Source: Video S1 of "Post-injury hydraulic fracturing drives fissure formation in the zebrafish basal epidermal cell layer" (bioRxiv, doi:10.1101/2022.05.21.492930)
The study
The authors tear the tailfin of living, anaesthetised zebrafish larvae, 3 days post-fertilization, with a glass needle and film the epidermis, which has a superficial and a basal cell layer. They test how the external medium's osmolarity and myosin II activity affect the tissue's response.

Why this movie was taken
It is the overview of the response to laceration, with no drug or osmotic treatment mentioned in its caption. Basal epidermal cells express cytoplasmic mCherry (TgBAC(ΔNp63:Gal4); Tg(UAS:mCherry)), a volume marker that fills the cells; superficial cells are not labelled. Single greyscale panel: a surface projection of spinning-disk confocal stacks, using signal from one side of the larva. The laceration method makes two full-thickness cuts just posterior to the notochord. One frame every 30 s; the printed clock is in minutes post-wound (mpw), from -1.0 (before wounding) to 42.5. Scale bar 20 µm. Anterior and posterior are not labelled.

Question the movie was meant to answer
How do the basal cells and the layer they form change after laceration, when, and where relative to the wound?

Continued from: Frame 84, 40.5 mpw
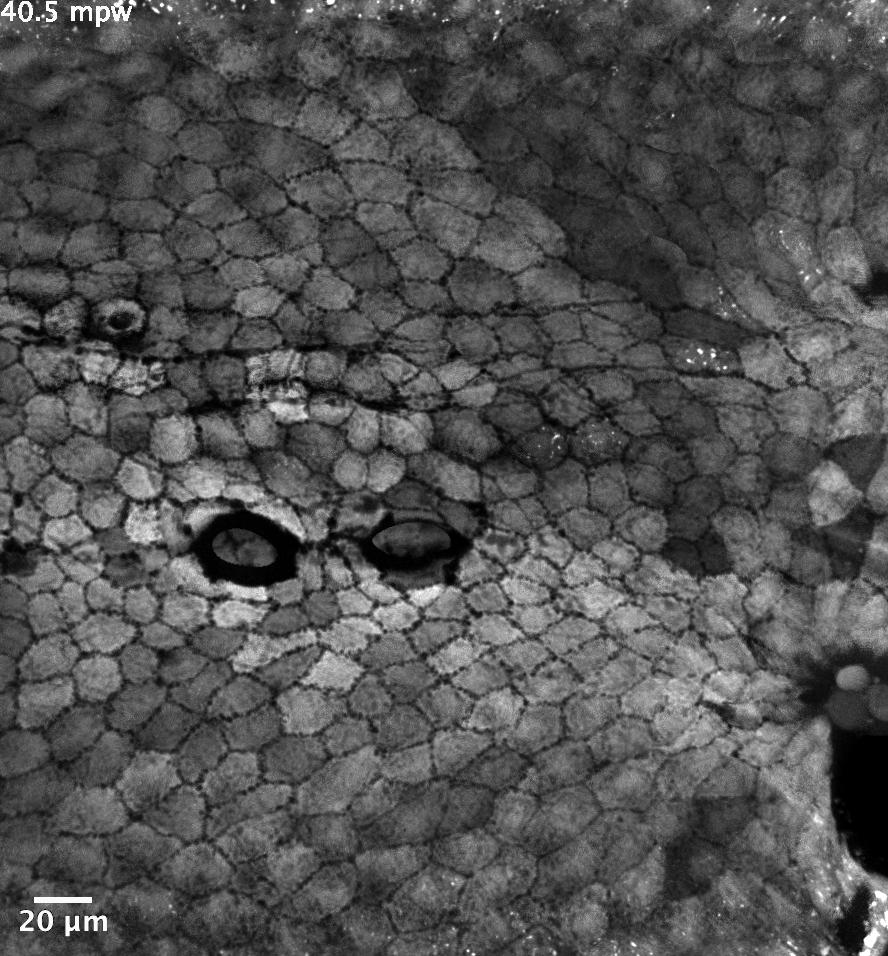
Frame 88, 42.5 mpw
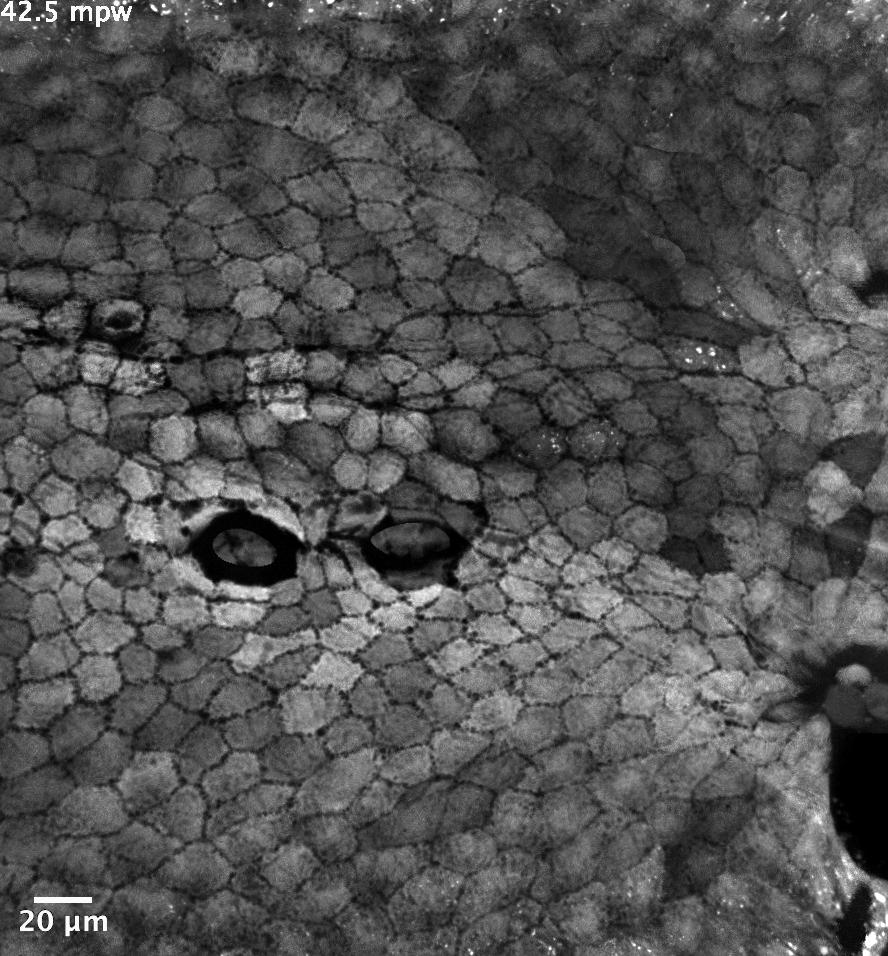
The basal layer ends the movie almost stationary and still slowly resealing, with the wound open and a little wider. Landmark cells and neuromasts hold within about 1 µm over two minutes, and beaded borders persist across much of the fin fold, so contacts are not fully restored. The cleft in the compressed cells narrows, darkens again and then breaks into small pockets, all within successive half-minutes; such flicker probably includes focus changes. The rosette crease also persists. At the gap's apex, the dark space enlarges slightly and a dim, tapered wedge of tissue becomes clearer, consistent with slight margin retraction, while the brighter rounded cell flattens.

Overall, basal cells responded in overlapping phases: a fast, wound-graded advance lasting about six minutes, then a slower wave of separation passing through nearly stationary cells, with partial resealing behind it. Meanwhile the tissue nearest the cuts slipped back by several micrometres from its most advanced position, so the large gap reopened in view. Entry of external fluid remains the likeliest cause of separation, but mCherry alone cannot prove it.

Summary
Larval skin is a two-layered barrier: superficial cells seal it, while basal cells anchor it to the basement membrane. Tearing it exposes the tissue to mechanical and osmotic change. The basal layer was still until the cuts at 0 mpw, then moved toward them as a stretched sheet, fastest near the wound. The midline landmark cell kept moving at about 3.5–4.5 µm per half-minute until 2.5 mpw, while the outer fold behind the large gap had already slowed; most movement ended by 6–7 mpw. Sustained movement toward the wound suggests active crawling, with possible superficial contraction.

From 3–3.5 mpw, spaces opened between cells, and separation spread anteriorly through nearly stationary tissue, reaching the limit of view by about 24–30 mpw. Spaces were widest at about 7 mpw in the tongue and 9 mpw behind the large gap. Cells there then broadened and met again, channels became seams or rows of pockets, and round, mCherry-free inclusions appeared inside cells. From about 9 mpw, tissue beside the cuts also slipped back 4–6 µm, and the large gap, almost closed in view, reopened. At 42.5 mpw the layer was largely continuous, but beaded borders remained and the wound was open.

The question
The movie answers this clearly for the form, timing and spread of the response, but not for its cause. Basal cells first advance, elongating toward the large cut and tapering toward the slit (1.5 mpw). They then separate from one another, most strongly within about 100 µm of the wound (7.0 mpw). Separation later reaches cells anterior to the first neuromast while tissue nearer the wound reseals (24.0 mpw), and the layer is mostly continuous again by 42.5 mpw, although the cut itself has not closed. The mCherry projection cannot distinguish fluid entry, cell shrinkage and edge retraction, or show the superficial layer. Companion movies of the same study help: dextran in the medium enters the spaces, isotonic medium largely prevents them, and blebbistatin keeps them near the wound. External fluid entry aided by myosin II contractility is therefore likely. This is one larva, and the front leaves the field before its final extent is known.

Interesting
1. The separation front slows with distance, but unevenly. It covers roughly 15 µm/min at 7–9 mpw and about 9 µm/min at 9–13 mpw in the inner parts of both folds. At 13–18.5 mpw it makes 2–3 µm/min beyond the slit but 6–9 µm/min behind the large gap. This could reflect spreading fluid pressure or a weakening relayed signal. I am confident that it slows overall, but not why. Tracking an extracellular dye alongside calcium, in media of different osmolarity, could separate these.

2. Borders become beaded and cells gain round inclusions. At 24.0 mpw, rows of pockets outline cells, perhaps as persistent adhesions alternate with trapped fluid. Inside cells near the cuts, dark round inclusions appear from about 11–13 mpw; a companion movie shows PI3P-positive vesicles of this form, so cells may be swallowing fluid or membrane as they reseal. The patterns are clear; their link is a guess. Following dextran from the spaces into vesicles would test it.

3. The advance partly reverses. From about 9 mpw, the large gap's margin retreats by roughly 14 µm and nearby cells by 4–6 µm, while the neuromasts stay put. The pull toward the wound may relax, or weakened contacts may no longer hold tissue forward. The retreat is clear; its cause is not. Comparing it with myosin II inhibited or in isotonic medium would help.

